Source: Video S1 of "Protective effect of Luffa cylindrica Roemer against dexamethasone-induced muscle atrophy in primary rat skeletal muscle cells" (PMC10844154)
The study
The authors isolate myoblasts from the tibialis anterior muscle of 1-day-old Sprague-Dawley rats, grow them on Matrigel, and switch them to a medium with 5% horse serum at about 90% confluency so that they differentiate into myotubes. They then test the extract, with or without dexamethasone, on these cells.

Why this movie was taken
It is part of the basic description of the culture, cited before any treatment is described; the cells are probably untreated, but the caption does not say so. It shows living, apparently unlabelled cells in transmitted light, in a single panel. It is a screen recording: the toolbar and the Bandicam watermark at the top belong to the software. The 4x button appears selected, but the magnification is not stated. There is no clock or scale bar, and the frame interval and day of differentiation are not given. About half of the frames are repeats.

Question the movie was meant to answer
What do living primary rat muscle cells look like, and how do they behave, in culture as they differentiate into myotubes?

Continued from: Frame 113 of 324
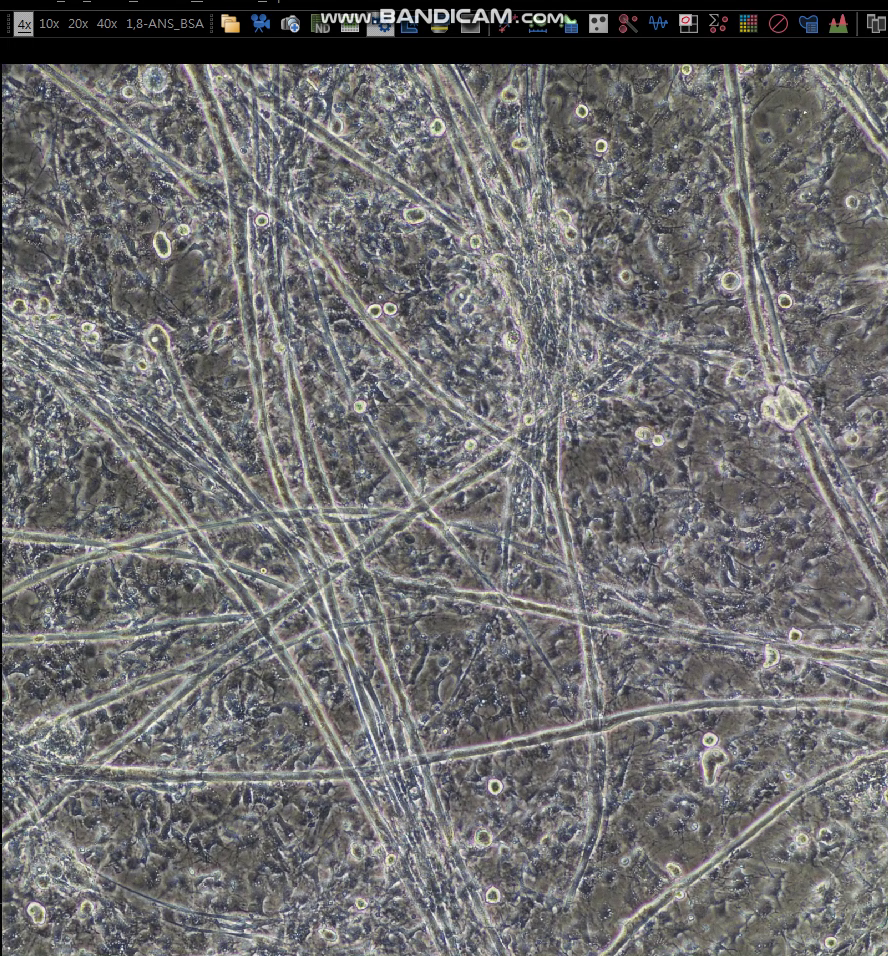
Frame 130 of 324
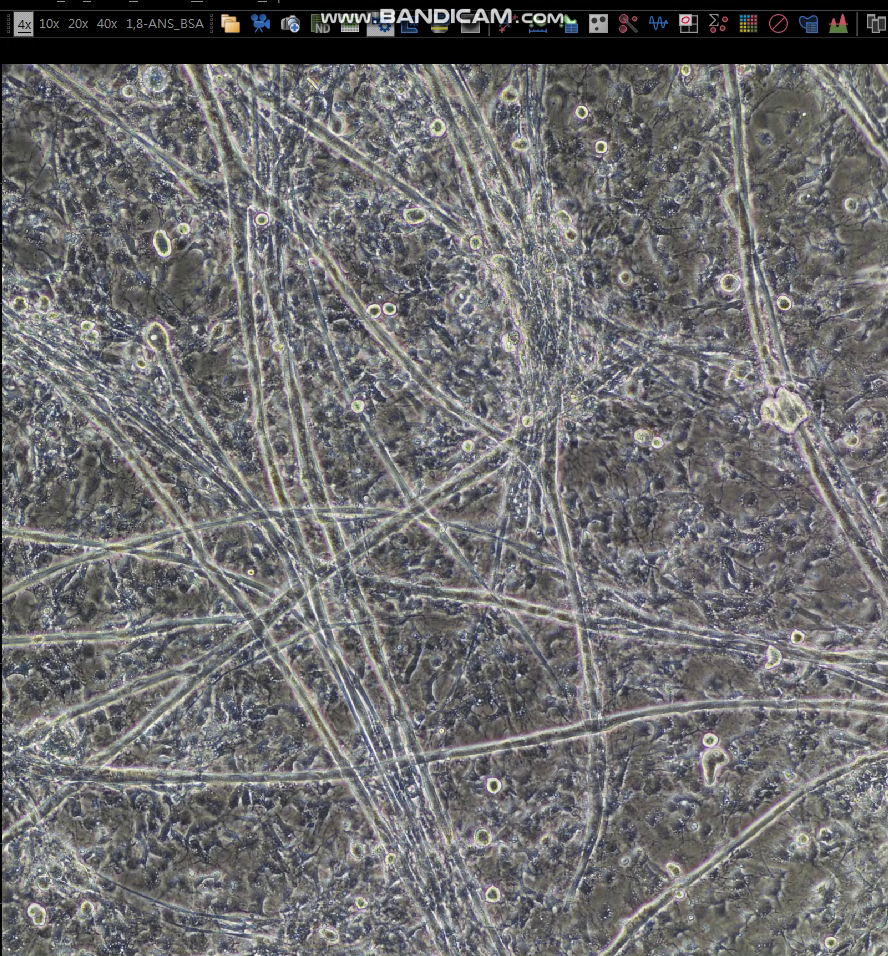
The nearly horizontal bundle relaxes, and later the central crossing is pulled the other way, toward the left-hand side. Immediately after frame 113, the start of the bundle and the small particle slip back toward the left while the round cells at its far end edge outward, so the two ends separate and the twitch is complete. The culture then shows almost no movement, although much of that pause is repeated pictures.

Only at the end does the particle jump outward much further. The tubes at the crossing and the bundle running down from it shift the same way, while cells well above and below hardly move, so the displacement is concentrated in the tubes and not the dish. The particle goes further than the tubes around it, so it may be loosely held and exaggerate the motion. Probably tubes on the left-hand side are shortening as myosin pulls on actin; the same outward tug was seen around frames 30, 60 and 90. It has not yet returned.

The left-hand fan stays at rest. The thick tube and the upper central bundle show no clear new twitch.

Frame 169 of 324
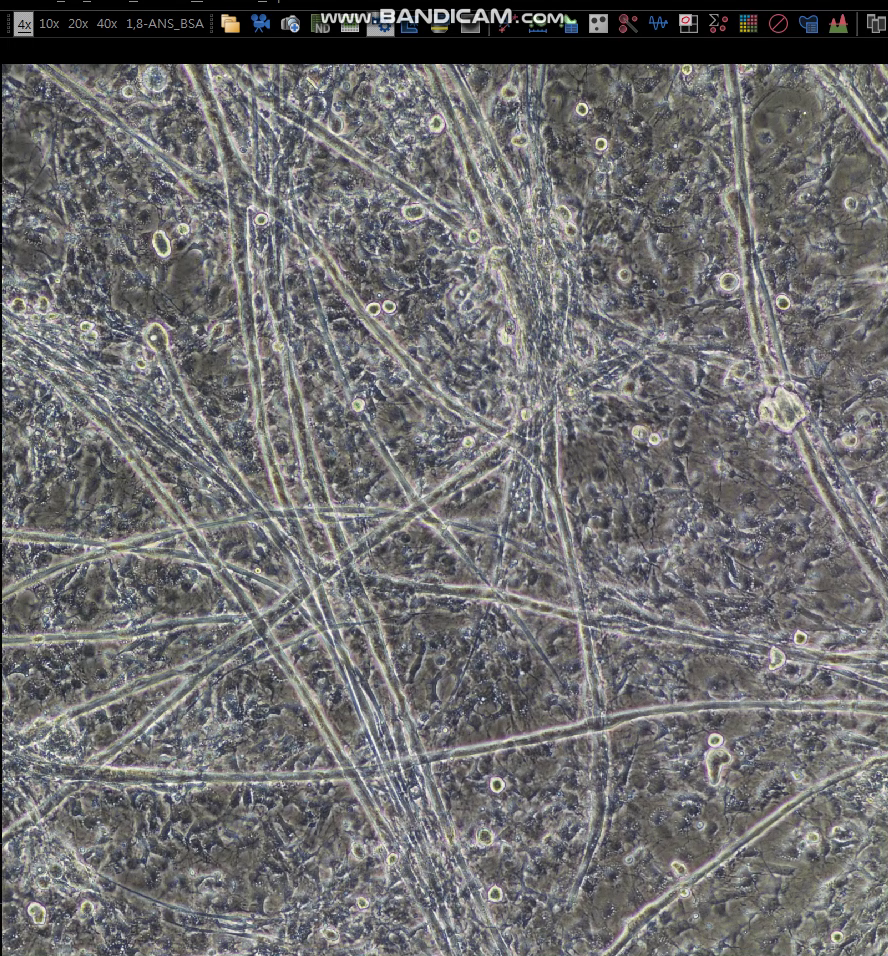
Nearly every active group twitches in this interval, and it ends with the upper central bundle contracting again. At its start that bundle gives a very brief twitch: its crossing is drawn up along the bundle in the first frame and is back within two or three. The left-hand fan then jumps outward and slips back, while the lower-right tissue is strained outward and recoils over the same few frames. Next, around frames 139 to 144, the thick tube narrows to a bright-cored band with its swelling drawn up, and recovers, its fourth twitch. Near frame 157, tubes on the left-hand side pull the central crossing outward again.

Late on, the lower-right tissue moves outward, and a frame or two afterward the upper bundle pulls its crossing up; neither has relaxed. Recurrence in the same places and directions fits tubes that depolarize spontaneously and reload their sarcoplasmic calcium between events, though neither step is visible.

The order of regions differs from earlier rounds: the fan moved with the thick tube at frame 90 but with the lower-right tissue here. That argues against fixed coupling, and the different directions of pull argue against drift.

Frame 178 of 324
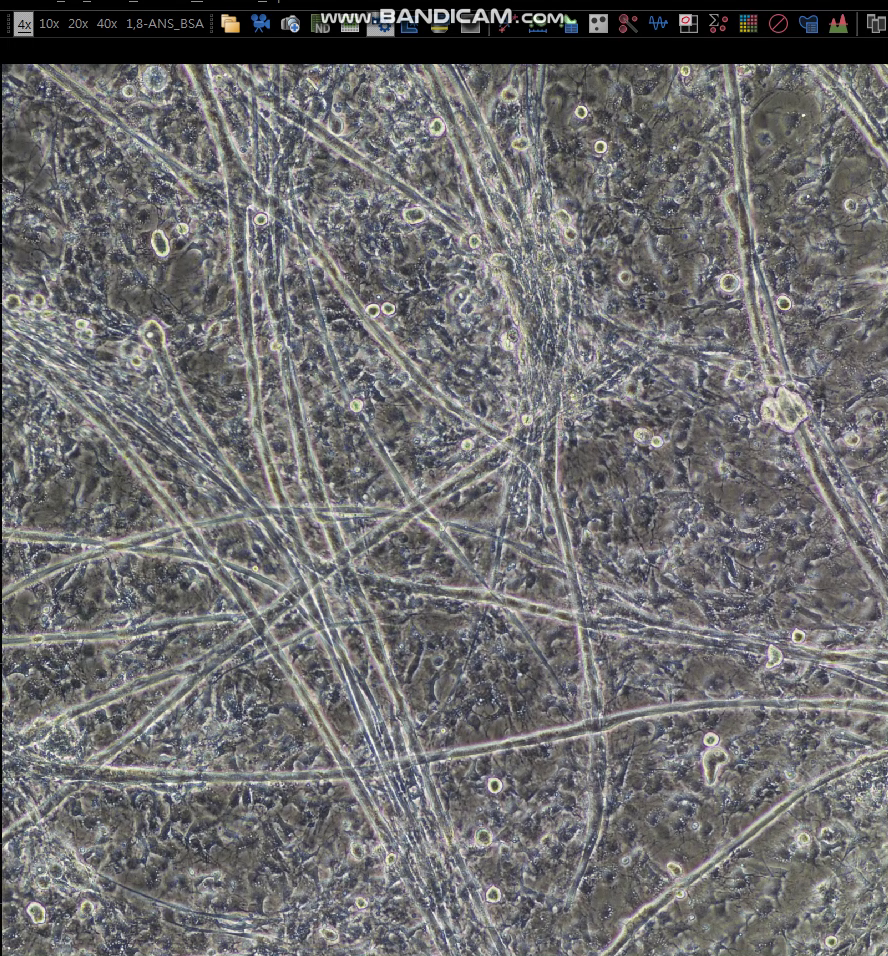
The upper central bundle relaxes from the contraction that was unfinished at frame 169, and the left-hand fan contracts. The bundle stays pulled up in the first new picture after frame 169, and its crossing and round cells have slid back down by the current frame, with the pair of round cells beside it following a shorter way. The recording repeats one picture for most of the interval, so the apparent hold does not tell how long the contraction lasted. Relaxation itself fits calcium being cleared and stretched tubes recoiling, although neither calcium nor voltage is visible.

The lower-right tissue starts moving inward earlier, while the bundle is still pulled up, so the two regions overlapped in strain but did not release together. This reverses its last outward excursion and again fits passive recoil.

By the current frame the fan's outer end and its round cells have been pulled outward, while cells at the top and lower left hardly shift. This repeats the fan's earlier abrupt outward pulls from an inward rest, probably by tubes shortening beyond the field, and has not yet relaxed. The thick tube shows no clear new twitch.

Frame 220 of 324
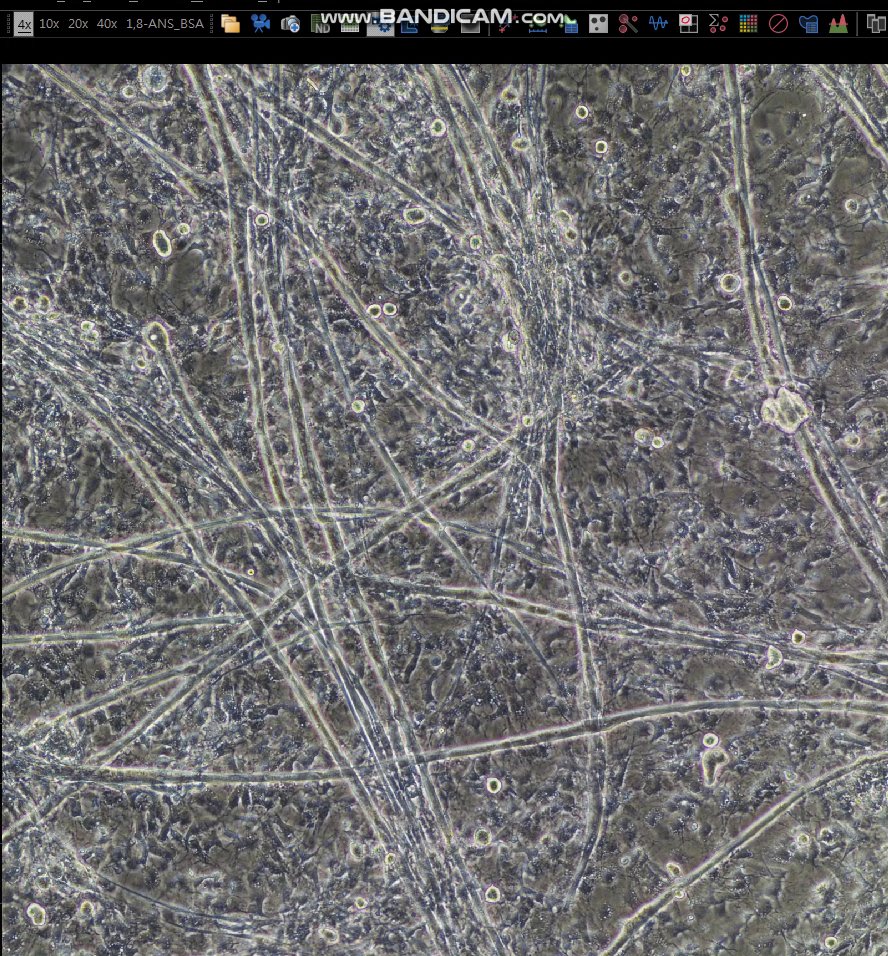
The culture is busy: the left-hand fan, the upper central bundle, the lower-right tissue and the tubes by the central crossing all twitch or are pulled at least once. The fan first slips back inward, completing the pull seen at frame 178. It then jumps outward twice more, near frames 192 and 216, each time returning within a few frames. So short outward pulls interrupt long inward rests, as expected if fan tubes beyond the field shorten and then recoil.

The upper bundle gives a brief twitch near frame 192, its crossing up in one frame and mostly back in the next, at the same moment as the fan. The lower-right tissue is strained outward near frames 182, 197 and 216, the last time together with the fan. Near the central crossing, the small bright particle is tugged outward three times and ends outward while cells just outside the tubes move little; a loosely held particle could exaggerate the motion.

The fan thus coincides once with the bundle and once with the lower right, while the lower right also moves alone. Separately paced tubes with chance overlaps would explain this, but an occasional shared trigger is possible. The thick tube shows no new twitch.

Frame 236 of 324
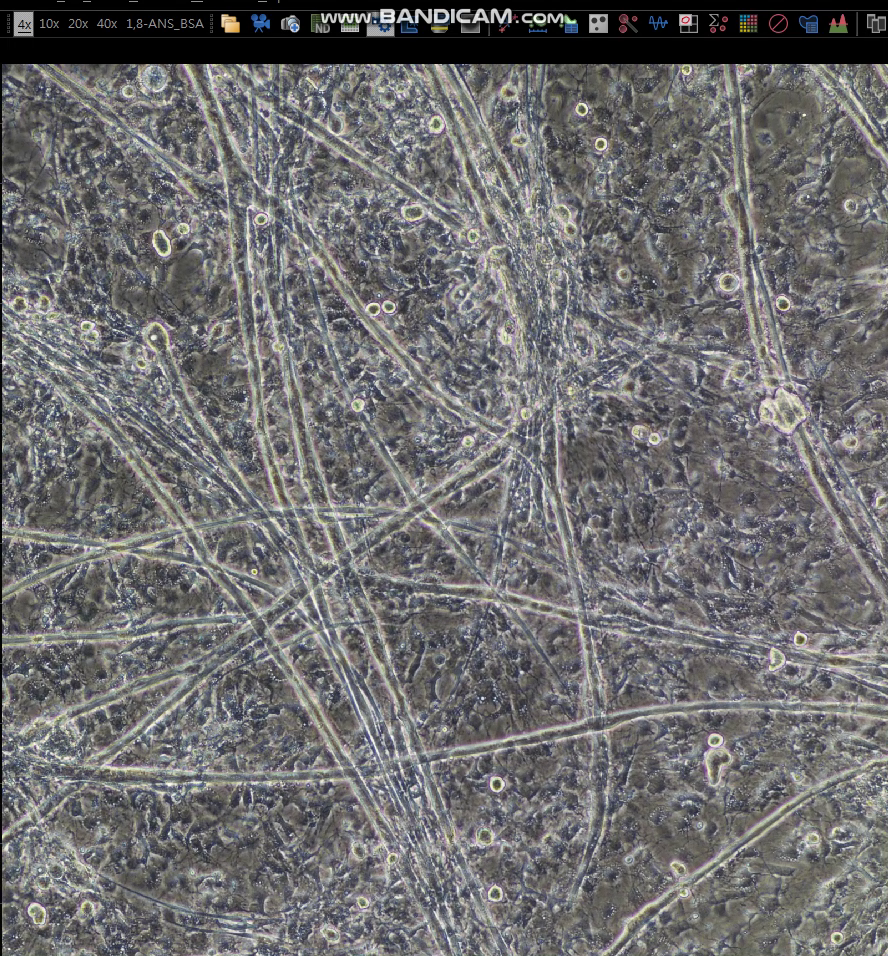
The upper central bundle twitches again after a quiet spell, and the lower-right tissue is strained outward at nearly the same time. Both regions hold still until the last few frames. Then the irregular pair and the nearby round cells begin to shift toward the field's edge, and a frame later the crossing and its round cells are drawn up along the bundle. The left-hand fan stays in place, so this is not stage drift. Neither region has relaxed yet.

The two regions moved in these directions, and in this order, at frame 169 as well. A mechanical or electrical link is possible: in one study, newborn rat myotubes often fired in concert (PMC5095645). But the lower-right tissue was strained three times between frames 178 and 220, only once within a few frames of any fan movement and never with a full bundle twitch, so chance overlap of two frequently active regions is at least as likely. Tubes beyond the field are still the probable pullers.

The small particle by the central crossing returns inward early and, at the end, is tugged outward again, probably by tubes on the left-hand side. The swelling edges slightly toward the contracting bundle, probably carried passively, with no clear twitch of the thick tube itself.

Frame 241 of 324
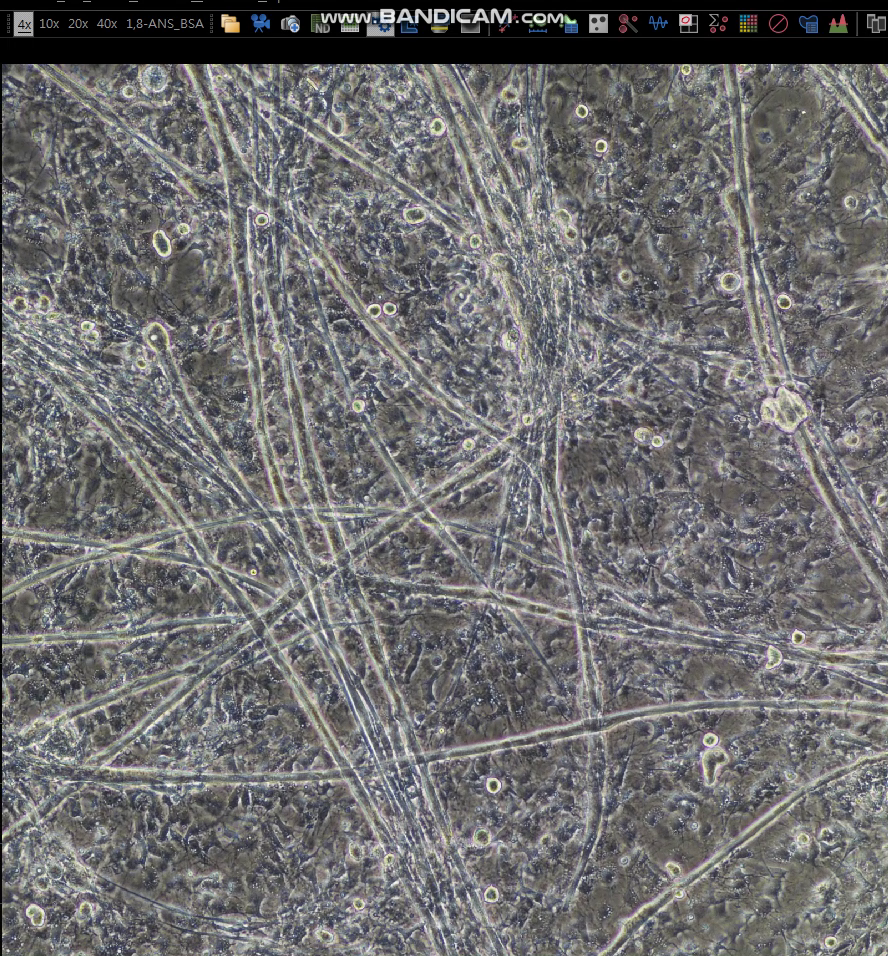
The upper central bundle relaxes, completing the twitch that had just begun at frame 236, and the lower-right tissue recoils with it. The bundle's crossing and the round cells beside it slide back down, while the irregular pair and nearby round cells move inward. Both shifts occur around the middle of the interval, the lower-right one perhaps slightly first, and then the tissue mostly holds. Probably calcium falls, myosin lets go of actin, and stretched tubes and matrix spring back.

The two regions have now been strained and released almost together. At frame 178 they released separately, so a rigid link is unlikely, but loose mechanical coupling or a common trigger remains possible. Round cells along the lower part of the culture also shift slightly the same way, so the recoil spreads through the carpet. Cells at the top and in the left-hand fan stay put, which argues against drift. The thick tube shows no new twitch.

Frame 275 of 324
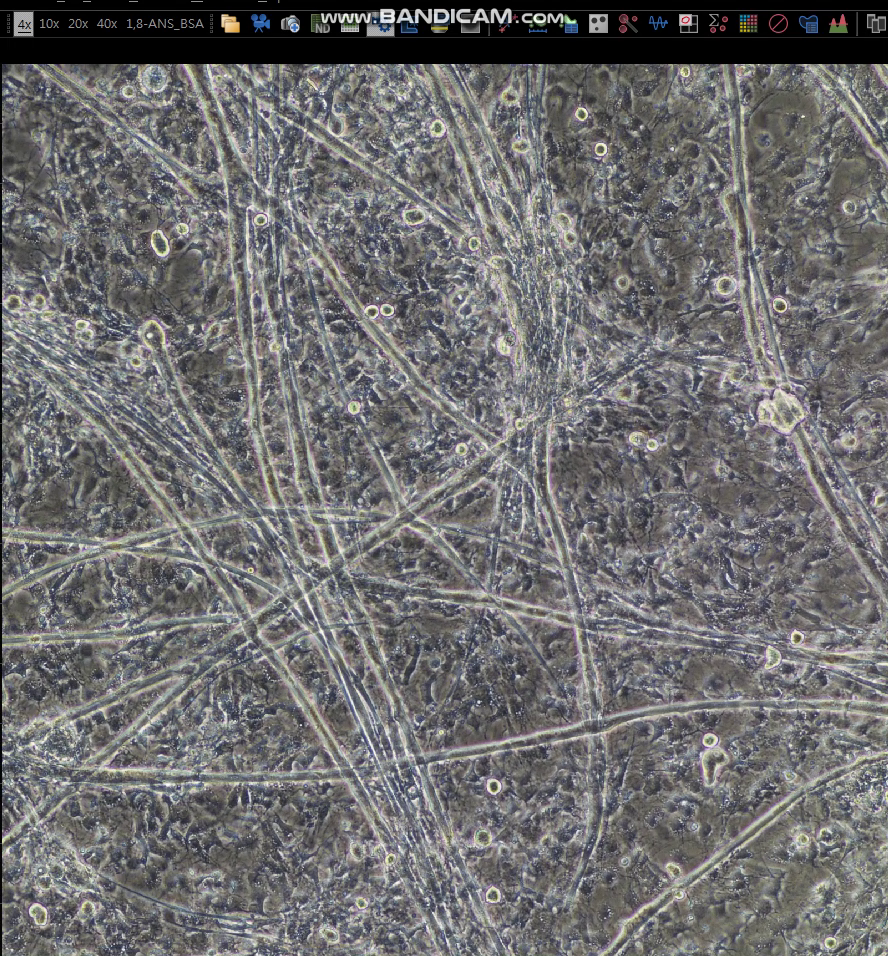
An oblique myotube joining the central and upper crossings shortens twice, an axis of pull that has not stood out before. Early on, the upper crossing and round cells beside it jump down toward the left along this tube in a single step and drift back over several frames. After a rest, the upper central bundle makes a full twitch of its own, from about frame 267, drawing the same crossing up along a different axis. It has not quite let go when, by the current frame, the crossing is pulled down the oblique axis again. The long tube below the crossing bends the same way, and beyond the crossing a strand of tissue in line with the oblique tube stands out, as if drawn taut.

Probably calcium-triggered myosin pulling within this tube drives both movements, the second of which has not relaxed. The abrupt pull and slower return fit active shortening followed by elastic recoil. The thick tube's swelling and neighbouring cells follow without the earlier focus change, so they are probably carried passively, and cells along the bottom barely move. The fan's outer end also jumps outward in the second pull but hardly in the first, so fan shortening may add to it. Between these events, the left-hand tubes and the lower-right tissue near frame 260 are each pulled and released once. One crossing can evidently be pulled by different tubes at different times.

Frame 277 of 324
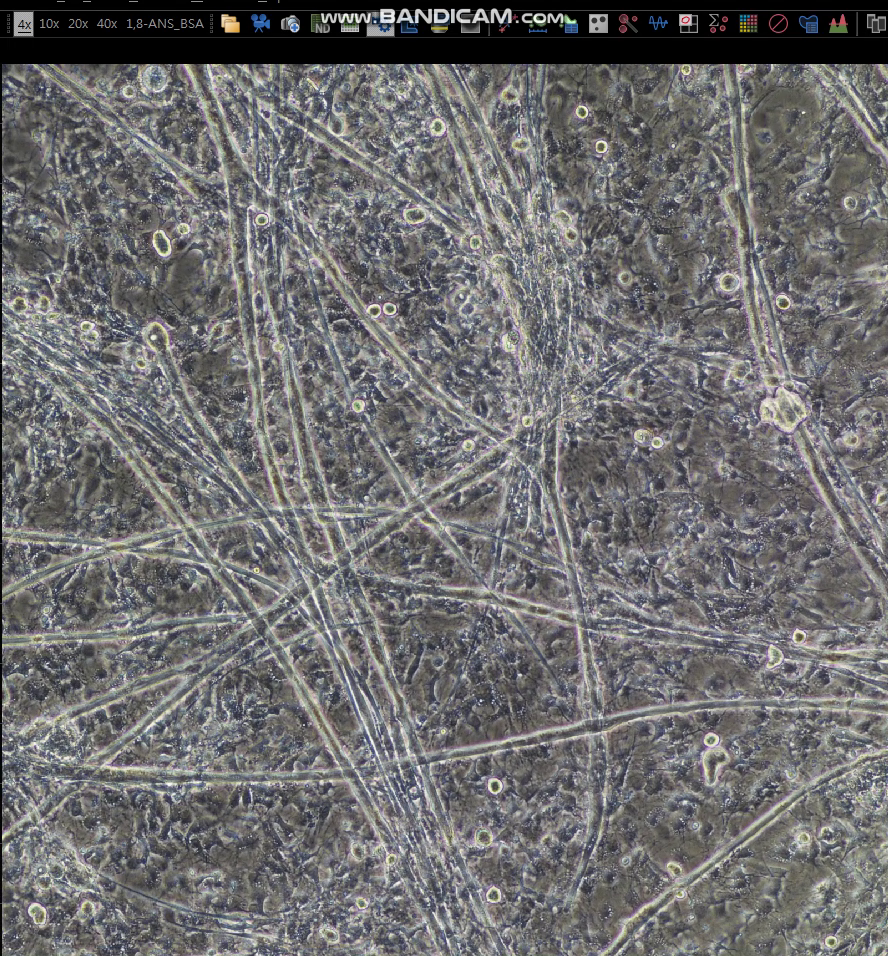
The oblique myotube is letting go, so its second pull also looks like a reversible twitch. The upper crossing and the round cells beside it spring back up and to the right along the tube's axis. The strand beyond the crossing stands out less, and the long tube below swings back toward its earlier course, both as expected when tension falls. Probably calcium is being cleared and the stretched tubes and matrix are recoiling; whether the recoil is finished is not yet clear.

The left-hand fan's outer end and the small particle by the central crossing shift inward in the same abrupt step. This shared return strengthens the idea that shortening toward the fan's side contributed to the pull, and it fits the inward position being the fan's resting state. The thick tube's swelling and nearby cells follow only slightly, apparently passively, while cells along the bottom stay almost still.

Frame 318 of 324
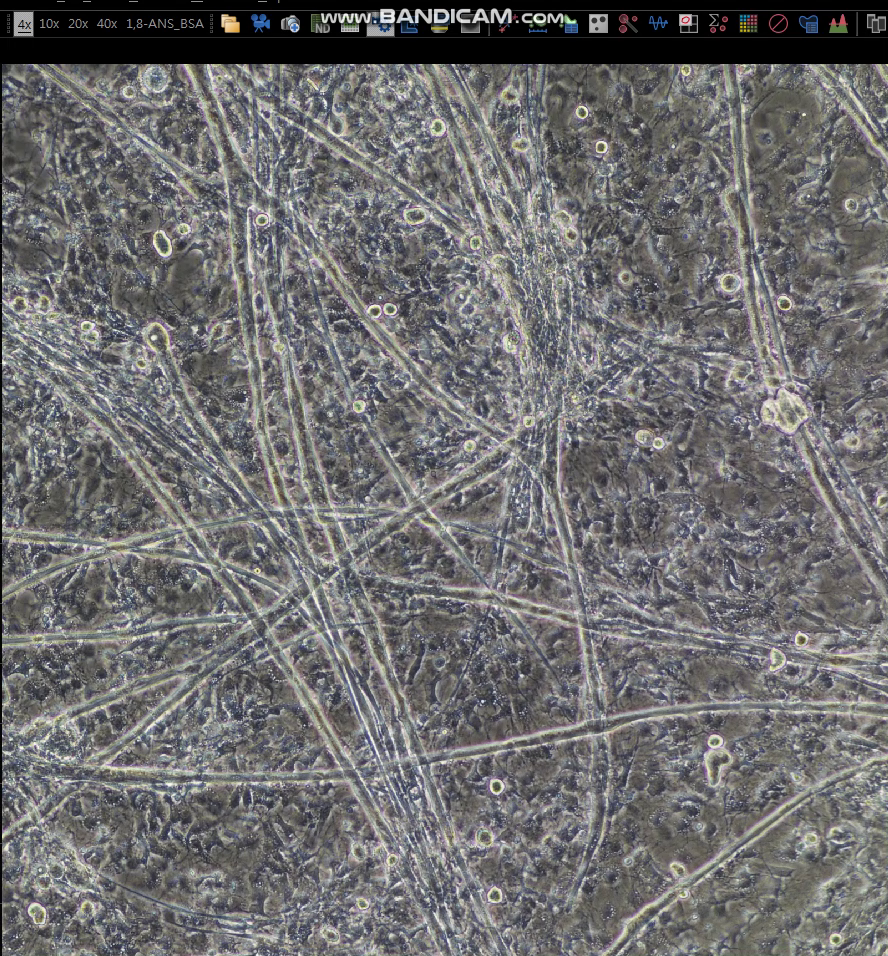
The nearly horizontal bundle and then the upper central bundle each make a complete twitch, while the lower-right tissue is strained again and again. Around frames 284 to 286 the central crossing and the start of the horizontal bundle are pulled strongly along it, as at frame 113, and settle back. This time the lower-right tissue near the field's edge moves outward as well, so tubes beyond the field seem to pull at the same moment.

About midway, the upper bundle draws its crossing and nearby round cells up along its axis, then lets them drop back quickly and hold. The crossing returns to its frame 277 position, so the oblique myotube's recoil was probably already finished then. The same crossing is thus pulled again along the bundle's own axis, supporting separately activated tubes. A return this quick fits intact calcium clearance and elastic recoil, though neither is measured here. Tubes on the left-hand side tug the small particle outward twice.

The lower-right tissue is also pulled near frames 291 and 301, the second time while the bundle is letting go, and once more in the current frame with the bundle at rest. This variable timing weakens the tight link suggested at frame 236. The swelling shifts only passively, as its tube shows no twitch. The left-hand fan stays close to its inward position, consistent with rest.

